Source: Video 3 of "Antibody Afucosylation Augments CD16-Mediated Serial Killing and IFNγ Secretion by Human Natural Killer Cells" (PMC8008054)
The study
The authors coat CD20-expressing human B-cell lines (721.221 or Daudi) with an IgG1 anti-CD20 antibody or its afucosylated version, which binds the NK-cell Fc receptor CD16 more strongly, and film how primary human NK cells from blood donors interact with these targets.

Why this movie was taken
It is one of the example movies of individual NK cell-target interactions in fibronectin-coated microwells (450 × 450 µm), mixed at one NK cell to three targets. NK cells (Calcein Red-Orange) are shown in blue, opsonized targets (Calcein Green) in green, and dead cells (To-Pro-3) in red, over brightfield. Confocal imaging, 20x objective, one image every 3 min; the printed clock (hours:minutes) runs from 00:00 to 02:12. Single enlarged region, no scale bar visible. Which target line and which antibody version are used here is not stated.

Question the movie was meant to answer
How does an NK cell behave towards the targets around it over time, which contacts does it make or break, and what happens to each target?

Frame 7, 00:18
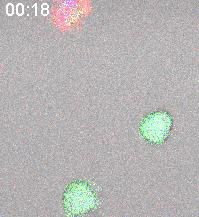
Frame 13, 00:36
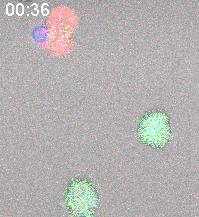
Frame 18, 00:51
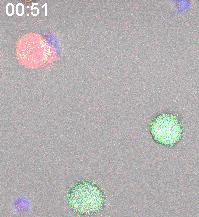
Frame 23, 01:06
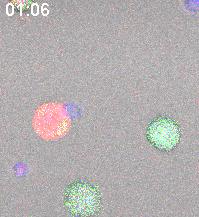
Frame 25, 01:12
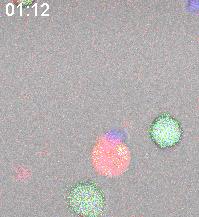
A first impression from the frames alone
One NK cell kills its two targets by two different courses: fast lytic swelling first, then slow blebbing with early partial leakage. Frames: the first target takes up To-Pro-3 by 00:09, about 6 min after visible contact, and swells while losing most calcein. The second is touched at about 01:21, may start leaking at 01:30, shrinks and blebs at 01:33, and becomes strongly To-Pro-3-positive only at 01:45-01:51. It then balloons. Established: perforin pores can lyse quickly, whereas granzymes drive caspase-dependent contraction and blebbing. Inference: the second hit delivered less perforin because granules or CD16 signalling were depleted, or because they were split between two contacts. The first target was also smaller and dimmer at the start, so target state is a real alternative. The second course is mixed, with leakage already present when blebbing starts.

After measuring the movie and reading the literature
One killer cell, two differently timed kills
In one film a natural killer cell makes its first target leak about 7 minutes after touching it, while its second target shrinks, throws off blebs and reaches the same half-way point at about 22 minutes; but this fast-then-slow order appears in only 1 of the 4 sequential pairs measured, so kill order is not shown to be the cause.

First, what failed. The reader's idea that the second hit carries less perforin cannot be tested here: the movie has no granule, granzyme, caspase or CD16 readout, and the only pair is unmatched, the first target having a little over half the area and under half the green signal of its neighbours before contact. The part that could be tested, that order predicts speed, came out against it. The second kill has the slower half-rise in 1 of 4 sequential pairs, namely this one. The others run 12 then 4 minutes, about 149 then 100, and 35 then 32.

What is seen is one NK cell and two targets. The NK cell touches a small, dim target by 00:03, which takes up To-Pro-3 by 00:09; it stays on the corpse, reaches a brighter target at 01:21 and kills it. Half of the final dye signal arrives about 7 and 22 minutes after visible contact. With the red channel alone the gap is smaller, about 6-7 against 12-21 minutes depending on ROI size. An untouched third target fades but never reddens, so bleaching is not the cause, though it may add to the early change in the second target. The second target contracts and blebs at 01:33, before strong dye uptake.

The contrast is not as clean as described. The first target is itself ragged and then lobed before it rounds up, and the second balloons in the end. The second also reaches 90% of its final signal sooner, about 32 minutes against 41-61, although the first curve is disturbed by rolling and by the NK cell. Dye entry at 01:30 is not clear.

Some evidence goes against my reading. The fourth kill in Video 5 takes 62 minutes against 32-35 for the first three, and repeated CD16 stimulation does lower perforin output (PMC6122987). A weaker second hit is therefore possible.

The paper plots first and second kill times, which overlap widely, without pairing them within one NK cell or scoring death form. Its Discussion already notes fast first and slower second kills and asks whether the mechanism changes. What it leaves out, in the text read, is the order of blebbing and leak in Video 3. Contraction before a swelling rupture is a known course, as in CTL targets (PMC9043813). I conclude that this is a real but single contrast, most likely ordinary variation. A caspase reporter and degranulation imaging, in size-matched targets hit first or second by the same NK cell, would decide it.

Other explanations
1. Less effective perforin at the second contact (CD16 shedding, granule use, or two contacts): about 20%. FOR: repeated CD16 stimulation lowers perforin per cell (PMC6122987); target 2 contracts before strong leak; slow fourth kill in Video 5. AGAINST: 3 of 3 other first-second pairs are not slower; nothing measures release.
2. Switch to death-receptor killing: about 5%. FOR: raised in the source Discussion. AGAINST: blebs about 12 min after visible contact, while FasL killing is described as slow (PMC5216932, abstract only).
3. Target 1 damaged, or touched before the cropped movie began: about 8%. FOR: small and dim. AGAINST: free of the NK cell and dye-negative at 00:00.
4. Display or bleaching artefact: about 2%. The untouched target fades without reddening, and blebs are visible in brightfield.

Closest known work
Nearest opened: PMC8008054 (source), which states the fast-first, slow-second pattern and the mechanism question. Left over: the order of blebbing and leak in this one pair.
PMC6122987 (opened): perforin per NK cell falls with repeated CD16 stimulation; the passages read do not compare death form by order.
PMC9043813 (opened): CTL targets die by apoptosis, secondary necrosis with volume increase, or primary necrosis; only TEM cells, which express more perforin, cause primary necrosis. Same death classes, different killer, no kill order within one killer.
PMC3464457 (opened): NK microwell kills recognised by calcein leak or blebbing; no order effect in the passages read.
Prager 2019 (ref. 57): not available; known only by title and the source's account.
PMC5216932: abstract only.

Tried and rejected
Needed tests. (1) Is the delay real: passed for onset; failed for the whole course. (2) Does order predict speed elsewhere: failed, 0 of 3 other pairs. (3) Does it hold with size- and calcein-matched targets: cannot be run; the only pair is unmatched. (4) Lower perforin, caspase or granzyme route: cannot be run, no readout. Rejected: automatic areas after 01:21, where target 2 merges with the dead cell; dye entry at 01:30 and 'target 1 swells without blebbing'. My earlier by-eye timings for other movies are replaced by ROI values; death form there remains by eye.

